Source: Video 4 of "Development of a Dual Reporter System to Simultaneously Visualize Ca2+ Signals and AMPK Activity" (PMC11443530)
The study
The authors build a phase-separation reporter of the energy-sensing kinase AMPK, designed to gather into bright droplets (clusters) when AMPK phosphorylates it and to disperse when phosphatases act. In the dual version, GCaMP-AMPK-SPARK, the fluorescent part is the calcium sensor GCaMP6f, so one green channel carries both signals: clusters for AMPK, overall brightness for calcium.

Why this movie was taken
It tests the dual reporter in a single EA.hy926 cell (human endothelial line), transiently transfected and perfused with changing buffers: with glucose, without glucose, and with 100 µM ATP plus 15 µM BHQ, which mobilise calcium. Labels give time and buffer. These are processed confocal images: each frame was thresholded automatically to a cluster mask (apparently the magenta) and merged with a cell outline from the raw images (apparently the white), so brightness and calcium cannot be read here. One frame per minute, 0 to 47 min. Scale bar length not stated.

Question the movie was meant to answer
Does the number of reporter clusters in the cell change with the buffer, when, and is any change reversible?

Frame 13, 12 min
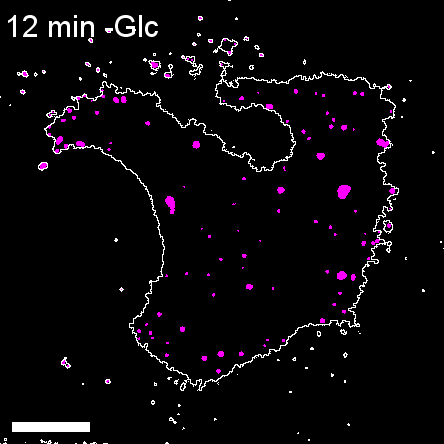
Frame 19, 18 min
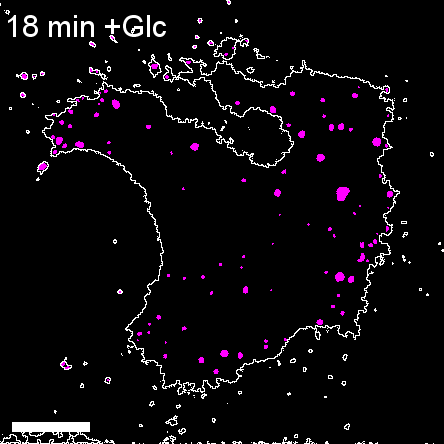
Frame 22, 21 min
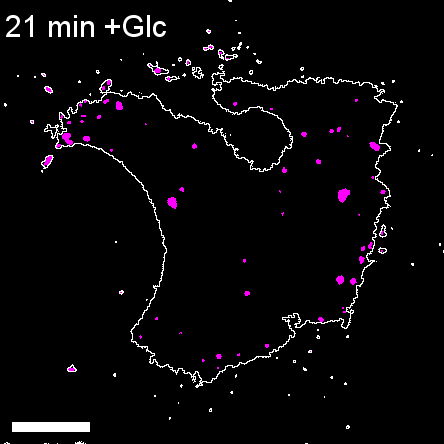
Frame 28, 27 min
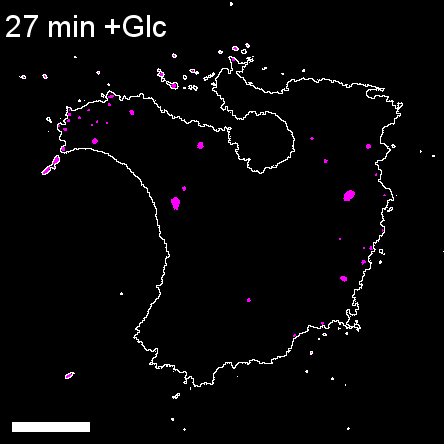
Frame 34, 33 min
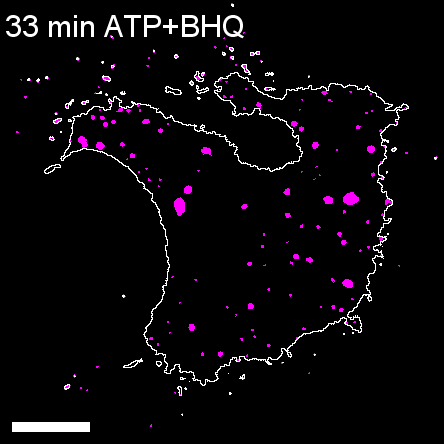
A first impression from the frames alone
The calcium response re-forms clusters at sites used by the glucose-free response. After correcting by eye for slow drift, several sites that held droplets at 8-20 min and then emptied or shrank to dots hold clusters again at 33-34 min. They include two central sites left of the right-hand patch and the site of the pair that fused at 13-15 min. The spot beneath the notch also recurs at 0-1, 9-21, 28, 30, 34 and 38 min onward. Condensates usually nucleate heterogeneously, so sub-threshold remnants, organelle contacts or AMPK-rich membranes could give the cell a positional memory. Many upper-lamella droplets do not return, and the second burst is dense, so chance overlap must be excluded.

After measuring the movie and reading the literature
Many returning clusters had dimmed, not vanished
In one cell, many reporter droplets that seem to vanish and return in the same place leave a faint spot in the brightness movie, while sites that truly emptied returned at about the chance rate under the strict cut, a test too coarse and small to rule out some site memory.

What counts against my reading comes first. Of 57 first-response sites that emptied in the mask, 36 returned, and I could trace only 13 of those continuously through the gap. Untraced sites as a group still returned above chance (0.45 vs 0.22). HeLa cells given repeated calcium stimuli also show overlap at sites with no detected remnant. So the explanation below covers many sites in one cell; it is not proved for each.

The first reader saw droplets raised by glucose removal empty and then reappear in the same places when calcium was mobilised, and asked whether the cell remembers where to build them. The coincidence of positions is above chance. The emptying is often only apparent.

The key control is Supporting Video 5, the same cell in intensity, aligned with zero shift in all nine frames tested. There 58 of 80 first-response sites keep a detectable spot during frames 28-33, against 28% of random points. Since 23 sites never emptied in the mask, at least 35 of the 57 that did have a faint spot. The tracker carried 29 of 80 sites through, against 4 of 300 displaced seeds. The reader's constellation near the notch is seen before glucose removal and faintly through the trough, though one of its sites is close to the weaker random spots.

Sites with a remnant held a second-response spot in 68% of cases against 26% for shuffled positions. Strictly emptied sites did so in 21% against 18% (n=24, p=0.41). Looser or brighter-spot settings give marginal excesses (p=0.027-0.047). With 4-5 pixels of registration error, this cannot exclude a modest positional memory.

Why the mask misleads is inferred from the Methods: squared frames and an automatic threshold applied to a GCaMP reporter that is dim at resting calcium. After ATP and BHQ, spots already present gained a median 2.8-fold amplitude while their surroundings gained 1.75-fold. Calcium brightening and real regrowth cannot be separated here. Many second-response spots look new, but tracking failures inflate that number.

In HeLa, positions overlap between responses in three of three cells examined; the comparison is biased because shifted points leave the cell, and remnants are dim in EGTA.

The paper says this cell's clusters 'dissolved', yet elsewhere notes persistent large droplets and hypothesises that remaining clusters reflect a memory of AMPK activation. Figures 2 and 3 show no positional analysis. The reader's 'sub-threshold remnants' option is the best supported; re-nucleation at emptied sites is not shown. What remains is a caution: in this cell, the mask overstates how completely individual droplets dissolve.

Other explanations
1. Positional memory at fully emptied sites. For: marginal excess at emptied sites in some settings (0.32 vs 0.18, p=0.027; 0.29 vs 0.14, p=0.036); HeLa sites with no detected remnant: cell 4 0.58 vs 0.40 and 0.56 vs 0.38, cell 1 0.75 vs 0.29 and 0.58 vs 0.27, cell 2 0.50 vs 0.34 but 0.40 vs 0.32 at the higher trough cut. Against: strict cut at chance in frames 34, 35 and 38 for all spots; HeLa null is biased low because shifted points leave the cell, and remnants are dim in EGTA. About 17%.
2. Chance overlap in a dense second burst. For: shuffled overlap is 0.2-0.3 at R=5, so it can account for many returns at emptied sites. Against: remnant sites far exceed it. About 10% as main cause.
3. Brightening alone, no regrowth. For: cytosol brightens too, and the amplitude IQR overlaps the background gain. Against: median gain exceeds background; 190 of 303 frame-35 spots lack a pre-stimulus track of four or more points (inflated by tracking failures). Not separable here.
4. Focus change. The notch spot is diffuse and may move in z; untested.

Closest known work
Nearest: PMC11443530 (source, opened): same cell; persistent large droplets and 'memory' of remaining clusters. Left as new: only the site-by-site check that many mask-emptied sites keep a faint spot.
PMC12632607 (PINK1-SPARK, opened at passages): same design; reversibility not tested.
PMC12821035 (review, opened at passages): reset on dissolution is partial, residual signatures prime later responses; conceptual, not positional.
PMC12236490 (FUS condensation hysteresis) and PMC13554387 (LENG8 stress-granule seeds): search openings only, not opened; other systems.
No paper in my seven searches (titles and abstracts) reports SPARK droplets returning to emptied sites.

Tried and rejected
Global affine and quadratic registration (leave-one-out median 4-6 px for most long intervals) was replaced by local flow, still 4-5 px. Mask-only test of 'emptied' sites was positive (frame 19 to 34, R=5: 0.27 vs 0.15, p=0.005; R=3: 0.09 vs 0.05, p=0.12) but mask-empty is not intensity-empty. First HeLa script failed, rerun in a check. The HeLa no-remnant test is reported but not decisive, for the null and detection limits given. Videos 1 and 2 not opened.

